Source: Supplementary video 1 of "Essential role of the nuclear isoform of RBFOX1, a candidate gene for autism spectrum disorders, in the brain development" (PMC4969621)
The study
The authors introduce plasmids into cells lining the ventricle of embryonic mouse brains by in utero electroporation, knock down Rbfox1-isoform1 by RNAi, and examine the position, movement, shape and electrical properties of the resulting cortical neurons.

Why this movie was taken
It is the control half of a control/knockdown pair. ICR mouse embryos were electroporated at E14.5 with pCAG-EGFP plus a control RNAi vector against luciferase; coronal slices (250 µm thick) were cut at E16.5, cultured and filmed by confocal microscopy. Green is EGFP filling the electroporated cells; unlabelled cells are not seen. The single panel covers the upper intermediate zone and lower cortical plate. About 10 focal planes (about 50 µm) were merged per time point, taken every 8 to 15 min for up to 24 h; the exact interval for this file is not given, and no clock or scale bar is visible in the frames checked. White arrowheads are drawn on some cells; the paper does not explain them.

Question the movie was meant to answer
How do the shape and position of control neurons in this region change over time?

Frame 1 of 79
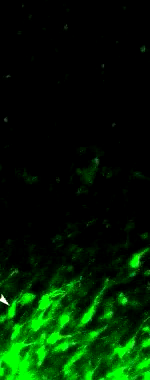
These are newborn cortical projection neurons about to enter the cortical plate. Progenitors lining the ventricle took up the EGFP and control plasmids at E14.5, and by E16.5 many of their daughters have reached the upper intermediate zone. From other work, such neurons first wander as multipolar cells, then become bipolar and climb radial glial fibres. The leading process extends and grips its surroundings, the centrosome moves into it, and dynein and actomyosin bring the nucleus after it in jumps. Because the control RNAi targets luciferase, which mouse cells lack, the movie should show this programme with Rbfox1-isoform1 intact, as the baseline for the knockdown.

At the start, the labelled cohort is still crowded in the intermediate zone, and the cortical plate beyond holds almost no EGFP-filled somata. That plate is probably packed with unlabelled, earlier-born neurons and glial fibres. Many front-line cells are already polarised: spindle-shaped somata extend a tapering process toward the plate, with a shared tilt that probably follows the local glial scaffold. One soma carries a leading process that seems to split into several branches, though overlapping cells in the merged planes could mimic this. Rounder cells nearby may be less polarised or seen end-on. A few cells lie slightly ahead; a single frame cannot show who is moving.

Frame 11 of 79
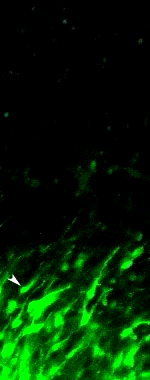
The neurons have started climbing, and they do it in steps: the leading process extends first and the soma catches up. The long spindle-shaped cell near the front shows this best. Its process lengthened toward the plate while its soma hardly moved; the soma then jumped forward between frames 4 and 6 and has since stayed nearly still. That order fits locomotion along radial glia, with the process probably anchoring ahead before dynein and actomyosin haul the nucleus. The jump is larger than the slight drift of the slice.

The cohort is not in step. The arrowed neuron advances modestly and now has a compact soma with a process pointing plateward, though it overlapped a neighbour midway. The bright front cell nearby gained almost nothing, so it is probably between jumps.

The apparently branched cell now ends in one thick process, but a gap within it midway suggests two overlapping neurons rather than a cell pruning branches. Thin processes reach ahead; EGFP-filled somata still hardly enter the plate.

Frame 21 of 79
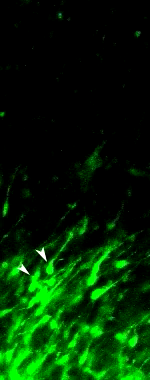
The first neurons are now breaking out of the crowded intermediate zone, and the leading somata have reached the lower edge of the cortical plate, further than slice drift alone would carry them. The newly arrowed neuron shows the rhythm. Its soma reached the edge of the packed group by frame 16, stayed there through frame 19, then stood clear by frame 20 as a compact body with a long plateward process. A thin process already lay ahead during the pause, which fits another cycle of process first, nucleus after; a neighbour overlapping it makes the exact start uncertain.

The long spindle cell repeats its cycle. After holding still from frame 5 to frame 12, roughly 1 to 2 h, its soma jumped again at frame 13, about two-thirds as far as before, then paused through frame 19 with its process still laid out ahead while two neurons closed up behind it.

The first arrowed neuron gained little and again merges with neighbours. The group behind it separates at times into parallel spindles, supporting several overlapping neurons over one branched cell.

A slender bipolar neuron at the field's edge, visible from frame 19, is already further into the plate, and probably climbed there from outside the view or focal volume.

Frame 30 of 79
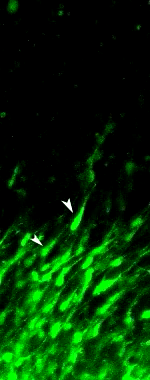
The neurons at the edge of the packed zone are now climbing singly into the cortical plate. The upper arrowed neuron shows what probably drives a jump. With its leading process already long at frame 22, its soma advanced sharply at frame 23 and kept moving to frame 25, more than twice as far as the visible end of the process, so the process became shorter and thicker; the tip ran briefly further ahead at frame 23. That fits a nucleus hauled toward a largely anchored process. The soma then took smaller steps as the process reached further ahead, and nearly stopped between frames 28 and 30. Its total gain far exceeds that of many cells behind it.

The lower arrowed neuron is slower to leave. It looks blunt, perhaps briefly forked, around frames 25–27, then becomes a slender spindle tilted along the shared path. The dense group behind it separates into individual bipolar neurons, strengthening the case for overlapping cells.

The slender edge neuron also climbed, then stalled. A faint structure ahead lengthened and became beaded. It now lines up with the upper neuron's process, but probably belongs to another, deeper cell.

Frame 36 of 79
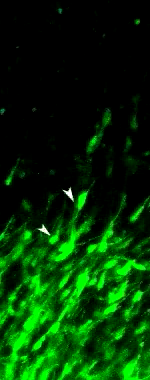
The neurons are now entering the cortical plate one behind another, each on its own cycle. The upper arrowed neuron stepped forward early, hesitated through frame 33, then extended a long, kinked process by frame 35 as its soma advanced again. By frame 36 the visible process is shorter, either because the soma closed on it or because the tip left focus. A strand behind this soma may be its trailing process, overlapped by the leading process of followers bunching below, perhaps on the same glial path.

The lower arrowed neuron gained little beyond drift and rounded into a compact soma with a thin process, so losing its spindle shape need not mean losing polarity.

The beaded structure ahead, which I took for one deeper cell, now looks more like two neurons in file: the rear swelling paused from frame 32, then jumped at frame 36. The edge neuron's soma remains stalled while its process reappears ahead. Additional faint bipolar cells have come into view deeper in the plate.

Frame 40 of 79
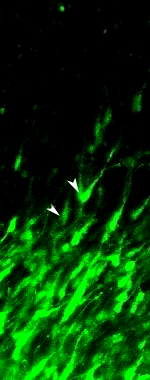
Several neurons now cross out of the packed zone together, each in a different phase of the cycle. The upper arrowed neuron is extending its process: after frame 37 this lengthens far ahead and bends sideways, while the soma gains little. By frame 40 the soma carries two processes in a V. It may be branching its leading process to sample paths, but a spindle that came up close behind it by frame 38 is then no longer separate, so two overlapping neurons are equally plausible.

The lower arrowed neuron does the opposite. Its soma creeps, then jumps clear by frame 40 as a slim spindle, supporting the idea that rounding had not cost it polarity. The neuron with the long process to its right also climbs, fastest around frames 37–38, its soma following a process already laid down.

The clump of followers separates into an advancing spindle and a stationary round cell. The edge neuron ends its stall and climbs again, so pauses here are reversible.

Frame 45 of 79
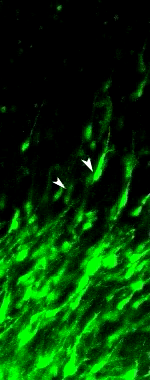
Two neurons have now separated and climbed on, resolving the V at the upper arrowhead. By frame 41 its left arm is a distinct slender cell, which then overtakes the arrowed neuron, so overlap rather than a branched leading process best explains the V. The arrowed soma advances most by frame 42, then slows. Its long bent process seems to be exchanged for another: in frames 41–42 a thick straight arm lies beside it, the two meet in a fork at frame 43, and by frame 45 the bent arm is a short side stub while a thin straight process runs past it. That could be a true switch of leading branch, though a crossing neighbour could contribute to the fork.

The neuron with the long process to its right waits with its process laid out, then its soma jumps between frames 44 and 45, a fast nuclear step after a long hold. A dimmer body remains behind, either its trailing end or another cell.

The lower arrowed neuron climbs in smaller steps while dimming, probably leaving the focal volume. The left-edge neuron also rises, compact behind a long, thin process.

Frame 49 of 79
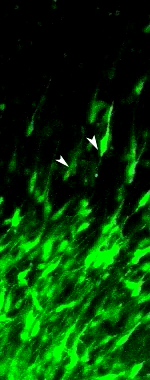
The upper arrowed neuron is bringing up its rear as it climbs. Its long soma contracts into a compact body by frame 46, drawing out a thin trailing process with a bead. The bead then stays almost fixed while the soma steps on and the thread fades, being almost lost by frame 49. This fits rear contraction, probably by actomyosin, leaving behind a stretched trailing process or a shed membrane fragment. The still bead also shows that this advance is not slice drift.

The small fork ahead stays attached until the soma reaches it, then disappears by frame 49, favouring a real side branch over a crossing neighbour.

The neuron to its right jumps again at frame 46, creeps, then steps at frame 49 into the swelling ahead, which could be a process dilation or another cell. The dim body behind it now separates and climbs, so it is another neuron.

The lower arrowed and left-edge neurons keep rising. Of the right-hand pair deep in the plate, one climbs nearly out of view while its follower gains little.

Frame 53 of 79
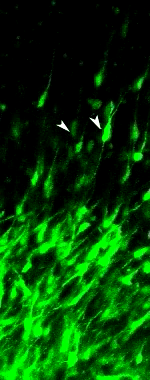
The neurons keep climbing in file, and separation now shows who was overlapping whom. The neuron that overtook the upper arrowed cell rises from its hooked outline as a compact soma behind a thin leading process, leaving a dim, nearly stationary cell behind. The lower arrowed body likewise resolves into two neurons, the fainter ahead.

The upper arrowed soma steps forward by frame 51, then holds while its leading process forks, one fine arm reaching sideways, perhaps testing another path. The thread behind it, which I had called almost lost, is clear again and runs back toward the packed zone, favouring a trailing process, possibly the future axon, over a shed fragment; a follower's leading process could add to it.

The neuron to its right rounds up by frame 50 and stalls, while the swelling ahead separates as another cell. The left-edge neuron, by contrast, advances throughout, keeping its process extended. Within the intermediate zone, a bent body splits into a departing spindle and a laggard, so recruitment continues.

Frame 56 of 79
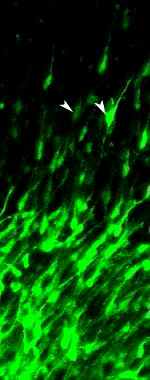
The upper arrowed neuron appears to be choosing between the arms of its fork. The fine sideways arm thickens and straightens by frame 56 while the soma steps up to its base and widens; the other arm shrinks to a dim stub, which could instead be a deeper neuron. The nucleus and its motor machinery have probably committed to the surviving arm. The trailing thread still runs back from the soma as it advances, which strengthens the case for a true trailing process.

The rounded neuron to its right ends its stall: it stays compact through frame 54, stretches, then jumps as a spindle by frame 56, while the cell ahead of it climbs further. The overtaking neuron elongates its soma before its largest step at frame 56; the left-edge neuron rises more steadily, slowing slightly.

Within the intermediate zone, one neuron holds a process across the shared tilt and another shortens into a rod without clear plateward gain, so not every cell is ready to climb.

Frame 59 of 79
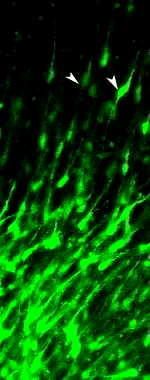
The neurons complete the move begun at the fork. The upper arrowed neuron has followed its sideways arm: its soma tapers into it by frame 57, climbs faster in each frame, and makes its largest step at frame 59, where it is a compact spindle tilted along the arm and trailing a process. A dim body stays close to where the fork had been, so the "shrinking arm" was probably a deeper neuron, not a retracting branch.

The lower arrowed neuron puts out a faint process by frame 57, then its soma makes its largest gains and overtakes an almost stationary neighbour. The left-edge neuron now spends the cycle differently, its process lengthening greatly while its soma gains little, perhaps preparing the next pull.

Within the intermediate zone, a large rounded neuron grows a thin plateward process, and the shortened rod beside it stretches into a tilted spindle. That rod was therefore probably pausing rather than unfit to climb. Another spindle has emerged just above, following a fine process already visible, so recruitment continues.

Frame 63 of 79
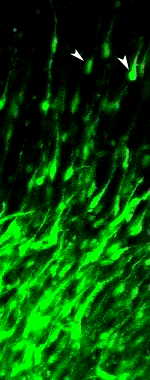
The left-edge neuron now makes the pull its lengthened process seemed to prepare: its soma climbs in every frame from 59 to 63, faster towards the end, along the long fibre already laid down. The neuron below follows in line, elongating at frame 61, stepping up by frame 62, then rounding by frame 63. A thread spans the gap between them, probably one cell's trailing process overlapping the other's leading process, perhaps on a shared glial path.

The upper arrowed neuron advances mainly before frame 62, then slows as its rear becomes compact and its trailing process fades. The apparent side link ahead coincides with a neighbour coming alongside, so it need not be a new branch.

Near the packed zone, one soma jumps into its waiting process between frames 59 and 60. The large rounded neuron does not depart, but its plateward process thickens and its soma narrows into it, probably as cytoplasm, and perhaps the nucleus, moves forward while its rear stays put.

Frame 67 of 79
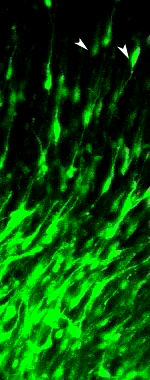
The neurons in the left-edge file advance out of phase. The leader climbs in every frame and has almost left the field by frame 67. Its follower stays rounded through frame 64, stretches and jumps over frames 65 and 66, then stops at frame 67. A third neuron below makes its main climb in frames 66 and 67. This fits each cell running its own nuclear-pulling cycle along a probably shared glial path.

The upper arrowed neuron gains little until frame 65. Its soma then elongates and moves into its leading process, whose visible tip barely shifts, ending as a spindle on a thin trailing process. The dimmer arrowed neuron climbs too, after a brief rounding at frame 64.

A tapered neuron leaving the packed zone climbs steadily while a small swelling behind it stays nearly fixed. The thread between them lengthens and thins, so its trailing process seems tethered and stretched, as a future axon might be. Deeper, one soma holds its place with processes splayed in a V, either multipolar or overlapping neighbours.

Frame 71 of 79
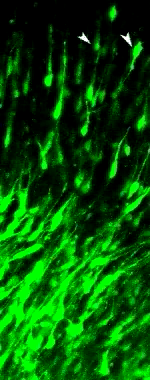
A neuron midway up the file now makes one of the clearest nuclear jumps. Its soma, nearly still until frame 68, moves far along its waiting process by frame 70, then almost stops. The process shortens and thickens as the soma arrives, as expected if the nucleus is hauled toward a process anchored ahead. Once the neuron in front steps away at frame 71, fine side arms appear on this process, so the follower probably both grips and samples its surroundings.

Its neighbours are in other phases. The upper arrowed neuron stalls after frame 68, broad-bodied with its trailing process retained; the dimmer arrowed one also gains little. The tapered neuron near the packed zone advances early, then mainly lengthens its process.

In the left-edge file, the leader is gone and its follower has rounded and stopped, while the third neuron climbs fastest at the end. Deeper, the V-shaped neuron still holds its splayed arms, which makes a multipolar cell likelier than chance overlap.

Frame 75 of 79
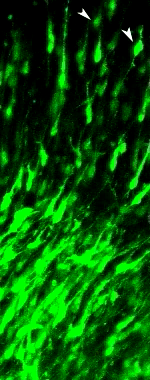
At the edge of the packed zone, one neuron completes a full process-then-nucleus cycle. Its leading process lengthens far plateward through frame 73 while its soma stays put, then the soma jumps along it in frames 74 and 75, drawing level with a neighbour that gains little. This is the order expected if the process anchors before dynein and actomyosin haul the nucleus. Beside it, a forked outline splits into two slim spindles by frame 73, so it was overlapping cells; the bulky neuron left behind bends across the shared tilt without departing.

Further into the plate, the stalled follower in the left-edge file climbs again, and the third neuron slows as its process stretches out of view. The neuron below the dimmer arrowed one climbs strongly after frame 72. The upper arrowed neuron remains stalled but polarised, with processes fore and aft.

The splayed neuron deep in the packed zone thickens and lengthens its plateward arm while its sideways arm is reduced to a fine thread at frame 74 and is hard to see at frame 75. Its soma stays in place, so it is at most beginning to turn from multipolar to bipolar.

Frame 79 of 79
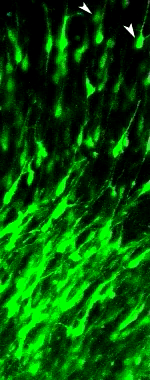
The neurons are still climbing at the end, each on its own cycle. At the edge of the packed zone, one spindle creeps until frame 78, then its soma jumps into its waiting process by frame 79. Its partner stalls from frame 77 and seems to grow a side arm from its front, perhaps testing another path, though a thin beaded fibre already crossed there; a smaller cell climbs up behind it. The bulky bent neuron pulls apart into a spindle leaning out at a shallow angle, with little plateward gain, and a laggard, so it was at least two cells. Deeper, the splayed neuron shows its thin sideways arm again beside the thick plateward one, and so is not yet simply bipolar.

The upper arrowed neuron, its soma barely moving, replaces a briefly branched leading process with a long, straight one, probably preparing another pull. In the left-edge file, the third neuron moves into its process, whose tip now bends sideways. A neuron midway into the plate advances and becomes triangular with a side projection, so a climbing cell need not stay spindle-shaped.

Since the start, the lower plate has filled with bipolar neurons while the intermediate zone remains crowded. With the control RNAi, many neurons thus alternate pauses and nuclear jumps and enter the plate singly, the baseline for the knockdown.

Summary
Newborn cortical neurons leave a crowded intermediate zone and climb singly into the cortical plate. At frame 1 the plate holds almost no EGFP-filled somata; by frame 79 many bipolar neurons occupy its lower part, while the intermediate zone stays crowded. At 8 to 15 min per frame, this spans roughly 10 to 20 h. Each neuron extends a leading process, waits, then moves its soma forward. The upper arrowed neuron jumped in frames 22–25 as its process shortened, and another midway up jumped in frames 68–70. From other work, dynein and actomyosin move the nucleus into the leading process (PMC5532600); motors, nuclei and glia are unlabelled here. The first somata reached the plate's lower edge by about frame 21, small files were climbing by frame 36, and recruitment continued to the end. Pauses were reversible, and neighbours were out of phase; the upper arrowed neuron's longest hold, frames 68–77, lasted about 1.2 to 2.3 h. Somata rounded or lengthened within the cycle, and some leading processes forked or grew side arms.

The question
Control neurons move from the intermediate zone into the plate in steps, alternating between compact, paused somata and spindles drawn into a leading process. The movie answers this clearly in qualitative terms. Position change is plainest across frames 1, 36, 53, 63 and 79; shape change in frames 22–25, 45–49, 56–59 and 68–75. The quantitative answer is partial: without a clock or scale, absolute speeds cannot be given. Slice drift contributes little: background specks in the plate shifted at most about an eighth as far as the upper arrowed neuron climbed. Overlap in merged planes hides identities, especially in the intermediate zone, and the multipolar-to-bipolar change is not completed in view: one splayed cell thickened its plateward arm but kept a thin sideways one (frames 67–79). In the companion knockdown movie the two arrowed cells gain only about a fifth to a third as much plateward distance over frames 19–79, but its frame interval is also unstated and the cells were chosen by the authors.

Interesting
Neurons in the intermediate zone lie obliquely, about 40° from the plate's vertical, whereas most in the plate stand within about 10 to 20° of it (frames 63 and 79). Climbing cells may turn at the boundary because glial fibres bend, or because oblique axons guide them below it. The difference is clear, the cause unknown. Co-labelling glia and axons while tracking single cells would distinguish these.

A bead behind the upper arrowed neuron stayed almost fixed while its soma advanced (frames 46–52), and another neuron's trailing thread stretched from a stationary swelling (frames 63–67). Trailing processes may be tethered early, as future axons; other work describes neurons trailing an axon as radial migration begins (PMC4231986). I am moderately sure of the tethering and unsure of axon identity here. An axon marker and laser cutting of the thread would test both.

Forks and side arms appear on climbing neurons (frames 43–48, 53–59, 71, 77–79), and the upper arrowed neuron followed its sideways arm. Branches may sample paths even during locomotion. Confidence is moderate, since overlap mimicked branching several times. Sparse labelling with unmerged planes, plus local disruption of actin in one arm, would test whether arms steer the soma.

